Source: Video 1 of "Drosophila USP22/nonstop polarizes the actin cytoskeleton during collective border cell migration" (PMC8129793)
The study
The authors study border cells, a small cluster of cells in the Drosophila ovary used as a model for collective cell movement in living tissue. They test what the deubiquitinating enzyme nonstop (the fly USP22) does in these cells.

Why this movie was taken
It is the introductory reference movie, with no knockdown or mutation of nonstop (genotype w1118/+; slbo-Gal4, UAS-GFP, Ub-His2A-RFP/+). It shows one egg chamber in a single panel. Green is GFP driven by slbo-Gal4, used to label the border cell cluster; magenta is His2A-RFP, which labels nuclei. The methods describe egg chambers dissected and cultured at 25°C and imaged by confocal microscopy with a 20× air objective, as z-stacks of 16–20 slices 2.5 µm apart; whether this movie is a projection is not stated. The printed clock runs from 0 to 390 min over 27 frames, about 15 min apart if evenly spaced (the general methods give 3 min). Playback is 10 frames/s. Scale bar 50 µm.

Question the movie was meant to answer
How do the shape and position of the green-labelled border cell cluster change over time, if at all, in an egg chamber without disruption of nonstop?

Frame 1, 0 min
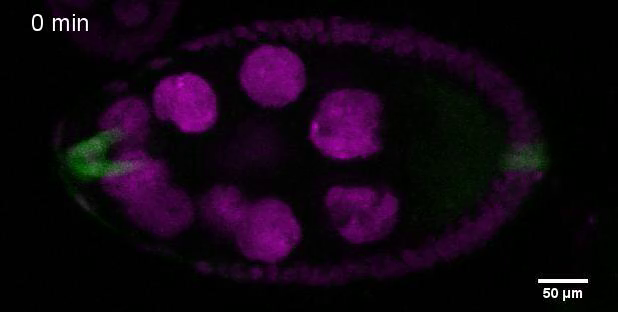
This is a living Drosophila egg chamber, probably at stage 9. Germline nurse cells, with large polyploid His2A-RFP nuclei, feed the oocyte at the posterior, and a somatic follicular epithelium wraps both. Small follicle nuclei crowd over the oocyte and posterior nurse cells but are sparse anteriorly. By the printed bar the chamber is about 490 µm long, roughly twice the 150–250 µm of stage 9 in other work (PMC8547955), so the bar probably overstates true distances about twofold; relative movements still hold.

From other work, two anterior polar cells activate JAK/STAT in neighbouring follicle cells. These switch on slbo, become border cells, surround the polar cells and leave the epithelium together. The cluster squeezes between nurse cells, gripping them through E-cadherin, while PVR and EGFR read oocyte-derived ligands and bias Rac-driven protrusion forward. Its arrival helps build the micropyle, the sperm's entry point (PMC10693066). This movie sets the reference, with nonstop undisturbed, for how the cluster's shape and position change.

Here the border cells are still at the anterior tip, with nearly the whole nurse cell compartment ahead of them. Two slbo-GFP-labelled arms extend posteriorly beside the first nurse cell nuclei from a common base. They are probably competing protrusions before one leader dominates, though an elongated cell body would look similar. Detachment is not evident. Posterior follicle cells also express slbo-Gal4, so their GFP does not mark arrived border cells; the oocyte's faint haze is probably yolk autofluorescence.

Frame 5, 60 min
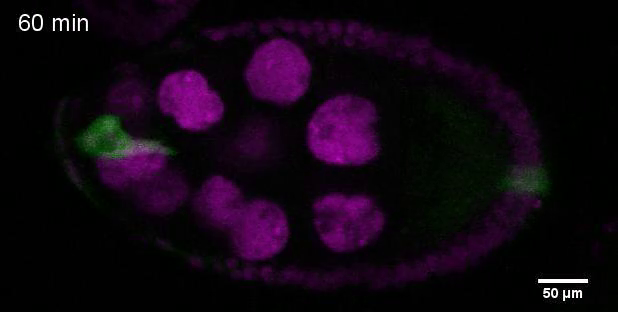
The border cells have resolved two forward arms into one leading protrusion and are starting to pull away from the anterior epithelium. By 30 min the shorter arm has been withdrawn and the slbo-GFP-positive body has rounded up. The other arm persists, and its tip gains about 35 µm by the printed bar over the hour, tapering between the nurse cells. This supports the earlier guess of competing protrusions, though a small focus change could exaggerate the loss of one arm.

The leader probably sustains Rac-driven actin growth and E-cadherin grip on the nurse cells, while tension passed through border cell junctions suppresses rival protrusions. The body follows slowly: its rear advances only about 10–15 µm, opening a gap from the anterior edge, so delamination is probably under way but not clearly complete. The dark centre may mark the polar cells, which largely lack slbo-Gal4 activity. The cluster's slight sideways shift partly reflects rotation of the whole egg chamber.

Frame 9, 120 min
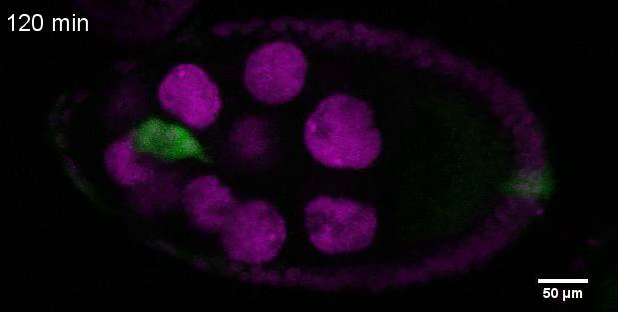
The border cells have delaminated and are now migrating as a free cluster. No slbo-GFP-positive link to the anterior epithelium is visible, and the gap behind them has grown from about 20 to 80 µm by the scale bar. Over the hour the rear advances roughly 55 µm but the leading tip only about 35 µm, so the cluster shortens: the following cells move up into space the leader had already opened. The front protrusion persists but becomes a short taper.

Probably E-cadherin grip on nurse cells lets the leader pull, while myosin II contraction frees the rear. A trailing tail at 105 min, gone by 120 min, fits such rear retraction, though one lagging cell would look similar. The cluster narrows where it enters the space between two nurse cells, and the nucleus beside its rear becomes crescent-shaped, perhaps compressed by its passage, although a change in focal plane could also explain this.

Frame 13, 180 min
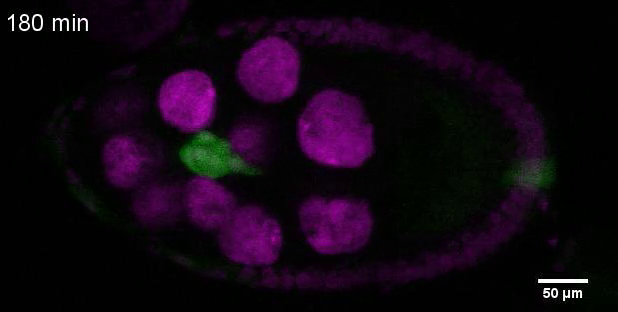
The border cells keep migrating as one compact cluster, with front and rear now well coupled. The rear advances about 47 µm and the tip about 50 µm, so overall length barely changes, unlike the shortening of the previous hour. Progress averages near 0.8 µm/min by the printed bar, probably nearer 0.4 µm/min in truth given the chamber's implausible length, but is uneven: it slows between 150 and 165 min, when the slbo-GFP-positive protrusion is short and blunt. By 180 min the tip has surged about 20 µm into a thin process on a narrow neck, with the body rounded behind it. The leader is probably renewing Rac-driven actin growth and E-cadherin grip there, while cortical myosin II holds the followers together.

The cluster now spans the gap between two nurse cell nuclei, heading along the central path, where other work finds that multi-cell junctions offer more space. The previously crescent-shaped nucleus loses its notch once the cluster has passed but stays small and irregular, so it has not recovered a round outline. Reversible compression remains possible, but simple overlap or refocusing fits as well.

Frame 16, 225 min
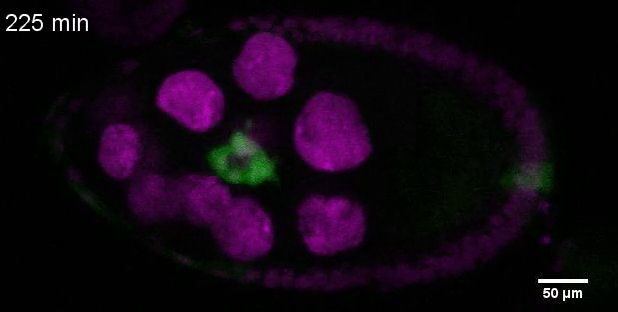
The border cells are slowing and changing from a tapered, single-leader cluster to a broader one that sends out processes in more than one direction. The rear advances steadily, about 28 µm, but the tip gains only about 20 µm. The cluster shortens as its forward process becomes stubby and the followers close up. From 210 min a faint side process appears, and by 225 min it tops a distinct slbo-GFP-positive lobe between nurse cells. The original leader's dominance is probably weakening, letting another cell probe with its own Rac-driven protrusion. In other work, clusters also use a slower rotating mode, and border cells can slide over the polar cells to exchange places (PMC5382290); the slowing and rounding fit this, though no rotation or exchange can be followed here.

The border cells now form a clear ring around a GFP-poor centre containing weak His2A-RFP signal, strengthening the idea that they carry the polar cells inside. Cluster rotation or a focal shift could have exposed this centre and the side lobe.

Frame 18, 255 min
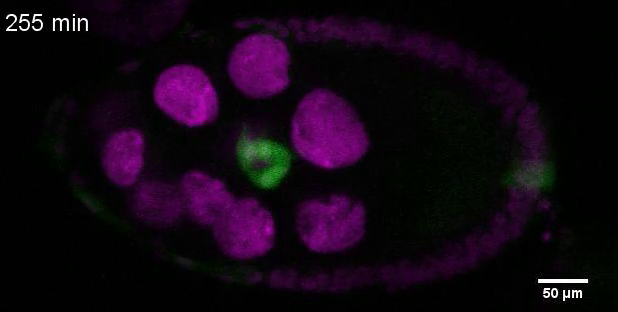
The border cells have rounded into a compact ring with no long forward leader, yet they keep moving toward the oocyte. The rear advances about 28 µm and the front about 16 µm, mostly after 240 min, shortening the slbo-GFP-labelled cluster from roughly 70 to 55 µm by the printed bar. The small forward spike has all but gone by 240 min and the followers close up, which fits the rounder, slower phase known from other work. Cortical myosin II and border cell junctions probably hold this form, while short protrusions, too small or out of focus to see, provide traction.

The side lobe has been drawn back into the body. Its faint process stays nearly fixed beside the nurse cells as the cluster passes, so by 255 min it lies at the trailing corner. It may be anchored by E-cadherin, although a new rear process would look similar. The GFP-poor centre persists as the cluster moves, further supporting enclosed polar cells. The cluster now abuts the most posterior nurse cell nuclei, still well short of the oocyte.

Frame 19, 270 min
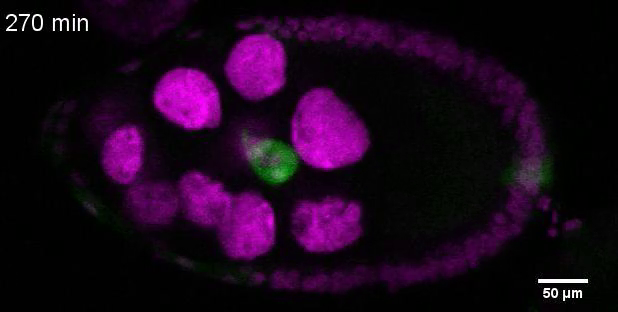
The border cells keep advancing as a rounded cluster while a rear process stretches out behind them. The front gains about 8 µm and the rear of the main body about 13 µm, although neighbouring nurse cell nuclei barely shift, so most of this is true migration. The tip of the trailing process moves much less, and its base is drawn into a longer taper.

This strengthens the earlier idea that the process is held to nurse cells, probably by E-cadherin, while the other border cells pull the cluster onward. The pale patch where His2A-RFP overlaps slbo-GFP at its base coincides with the blurred nurse cell nucleus that the cluster has been passing, so it is probably overlap with that nucleus and not the trailing cell's own. Myosin II would be expected to retract the process, but no release is visible yet.

The front now abuts the large posterior nurse cell nucleus, with no clear new leader. His2A-RFP in the GFP-poor centre is easier to see, but it rises by the same factor, about 1.5, as in the nurse cell nuclei, so the brightening comes from imaging; the signal itself remains consistent with polar cell nuclei.

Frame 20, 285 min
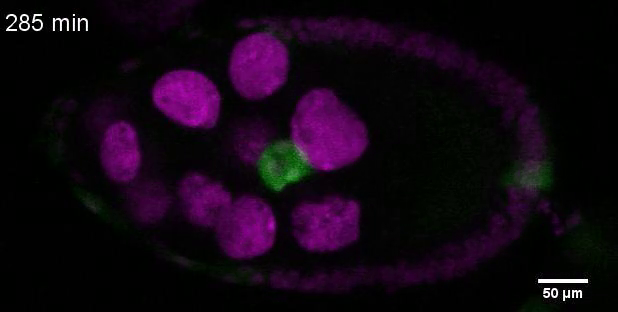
The border cells have let go at the rear and are pushing forward again. The trailing process is gone, leaving a smooth back edge. The rear of the main body moves up about 9 µm and the front about 13 µm, while the nurse cell nuclei hardly shift. This supports a rear attachment that eventually yields, probably through myosin II contraction and loss of E-cadherin grip. From other work, border cell clusters do generate contractile force at the rear (PMC6718686). The process could instead have left the focal plane.

The round cluster has also become angular. One slbo-GFP-positive corner wedges along the flank of the large posterior nurse cell nucleus, and another points sideways, with a concave edge between them. Two cells are probably probing different nurse cell junctions as the cluster finds a way around this nucleus, with neither clearly leading. The GFP-poor centre persists, though with less contrast than at 255 min.

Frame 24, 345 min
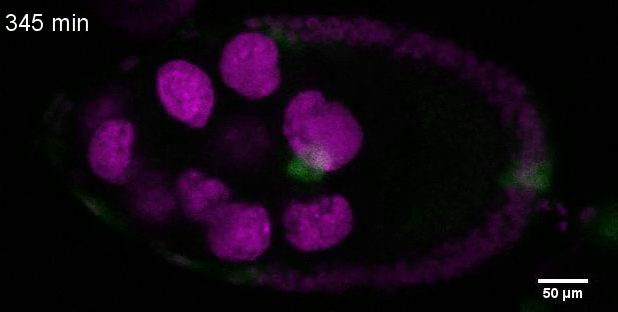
The border cells are passing around the large posterior nurse cell nucleus, apparently above or below it, since the overlap of slbo-GFP with His2A-RFP widens as they advance. The rear moves steadily, about 30 µm in the hour, and the visible front about 20 µm, although the nurse cell nuclei drift roughly 5 µm the opposite way, perhaps pushed by the growing oocyte.

At 300 min two lobes fork around a notch. By 315 min the cluster stretches along the nucleus's flank, suggesting one lobe has gained the lead, but two lobes recur at 330 min, so leadership probably remains unsettled. E-cadherin grip on the surrounding nurse cell membranes probably supplies traction for this detour.

By 345 min the cluster looks smaller and dimmer and its GFP-poor centre is lost. It has probably moved partly out of focus rather than shrunk or shed cells, as the blurred nurse cell nucleus behind it also fades. It has not visibly reached the oocyte.

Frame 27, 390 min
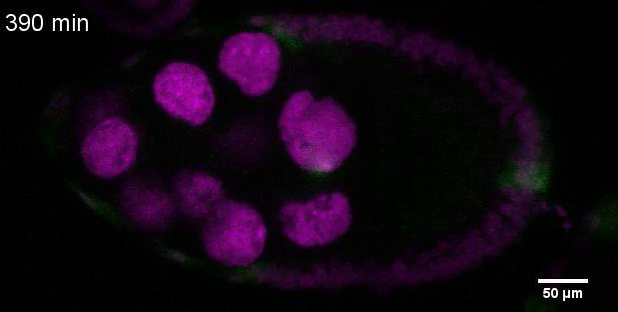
The border cells are probably continuing around the large posterior nurse cell nucleus, but they pass largely out of view before any visible arrival at the oocyte. At 360 min the slbo-GFP-labelled cluster still shows two lobes along the nucleus's flank. From 375 min it shrinks to a faint cap, its visible rear moving about 20 µm posteriorly while the front hardly advances. The nucleus itself drifts about 5 µm anteriorly, so the rear gains slightly more relative to it.

Posterior follicle cells keep their slbo-GFP, and cells at the front edge of the columnar follicular epithelium even brighten, perhaps future centripetal cells, so general bleaching is unlikely. Loss from the focal plane is therefore the likeliest reading; reduced GFP in border cells alone is possible, and nothing shows cells being shed. The cluster probably follows nurse cell junctions above or below this plane, using E-cadherin traction.

Overall, with nonstop undisturbed, the cluster extends a leader, detaches, migrates together and rounds up. Final docking remains unshown.

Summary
Border cells arise from the anterior follicle epithelium and travel together between germline nurse cells toward the oocyte. From other work, JAK/STAT and slbo specify them, oocyte ligands guide Rac-driven protrusion, and E-cadherin gives traction on nurse cells.

Distances here use the printed bar, which makes the chamber about 490 µm long. Stage 9 chambers measure 150–250 µm in other work (PMC8547955), so true distances and speeds are probably about half.

At 0 min two slbo-GFP-labelled arms extend from cells still at the anterior tip. By 30–60 min one has withdrawn and the other lengthens. By 120 min the cluster has detached, leaving a gap of about 80 µm, and it migrates as a tapered unit. Through 180 min it averages about 0.8 µm/min, with pauses and surges. From 225 min its single leader fades and a side lobe appears. By 255 min the cluster is a compact ring around a GFP-poor centre, probably holding the polar cells. A trailing process stretches at 270 min and is gone by 285 min. From 300 min two lobes repeatedly probe around the large posterior nurse cell nucleus. From 315 min the visible cluster shrinks and dims, until only a faint cap is left at 390 min, probably because it leaves the focal plane.

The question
The movie answers this partly. Position changes clearly: the cluster moves from the anterior tip (0 min), through detachment (120 min) and mid-route (180–255 min), to the posterior nurse cells (285 min). Its rear travels roughly 190 µm by then, close to two fifths of the chamber's length. Shape changes too: two arms at 0 min, one tapered leader at 60–180 min, a rounded ring about 55 µm long at 255 min, then an angular or two-lobed form at 285–360 min. No shed cells are visible. The 375–390 min frames cannot settle final shape or arrival, because the cluster is probably out of focus. With one chamber and no knockdown, the movie gives a reference, not evidence of what nonstop does.

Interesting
1. Main-body follicle cells retreat posteriorly as the border cells advance: the front edge of their dense His2A-RFP nuclei shifts about 60–75 µm. The two are not in step: the border cells trail this edge at 120 min and are ahead of it by about 255 min. From about 270 min slbo-GFP appears in cells at this edge and brightens to 390 min; these may be future centripetal cells, which express a slbo reporter at stage 10 (PMC10693066). I am fairly sure of the shift and moderately sure of that identity. Centripetal markers and volumetric imaging would test it, and slowing the border cells would show whether the two movements are coupled.

2. An anterior nurse cell nucleus is crescent-shaped beside the cluster at 120 min, oval by 255 min and round by 390 min. The cluster may squeeze nuclei reversibly, which would make them mechanical obstacles. Confidence is low: its visible area more than doubles over this time, long after the cluster has passed, so much of the change may be the nucleus moving into the focal plane. Three-dimensional imaging with a nuclear envelope marker, with and without softened lamina, would test it.

3. A side process that becomes a rear one keeps its tip nearly fixed from 210 to 270 min while the cluster moves past, then disappears. It may be an E-cadherin anchor released by myosin II. Confidence is low to moderate. Membrane, E-cadherin and myosin reporters, plus laser cutting of the process, would test whether it holds tension.

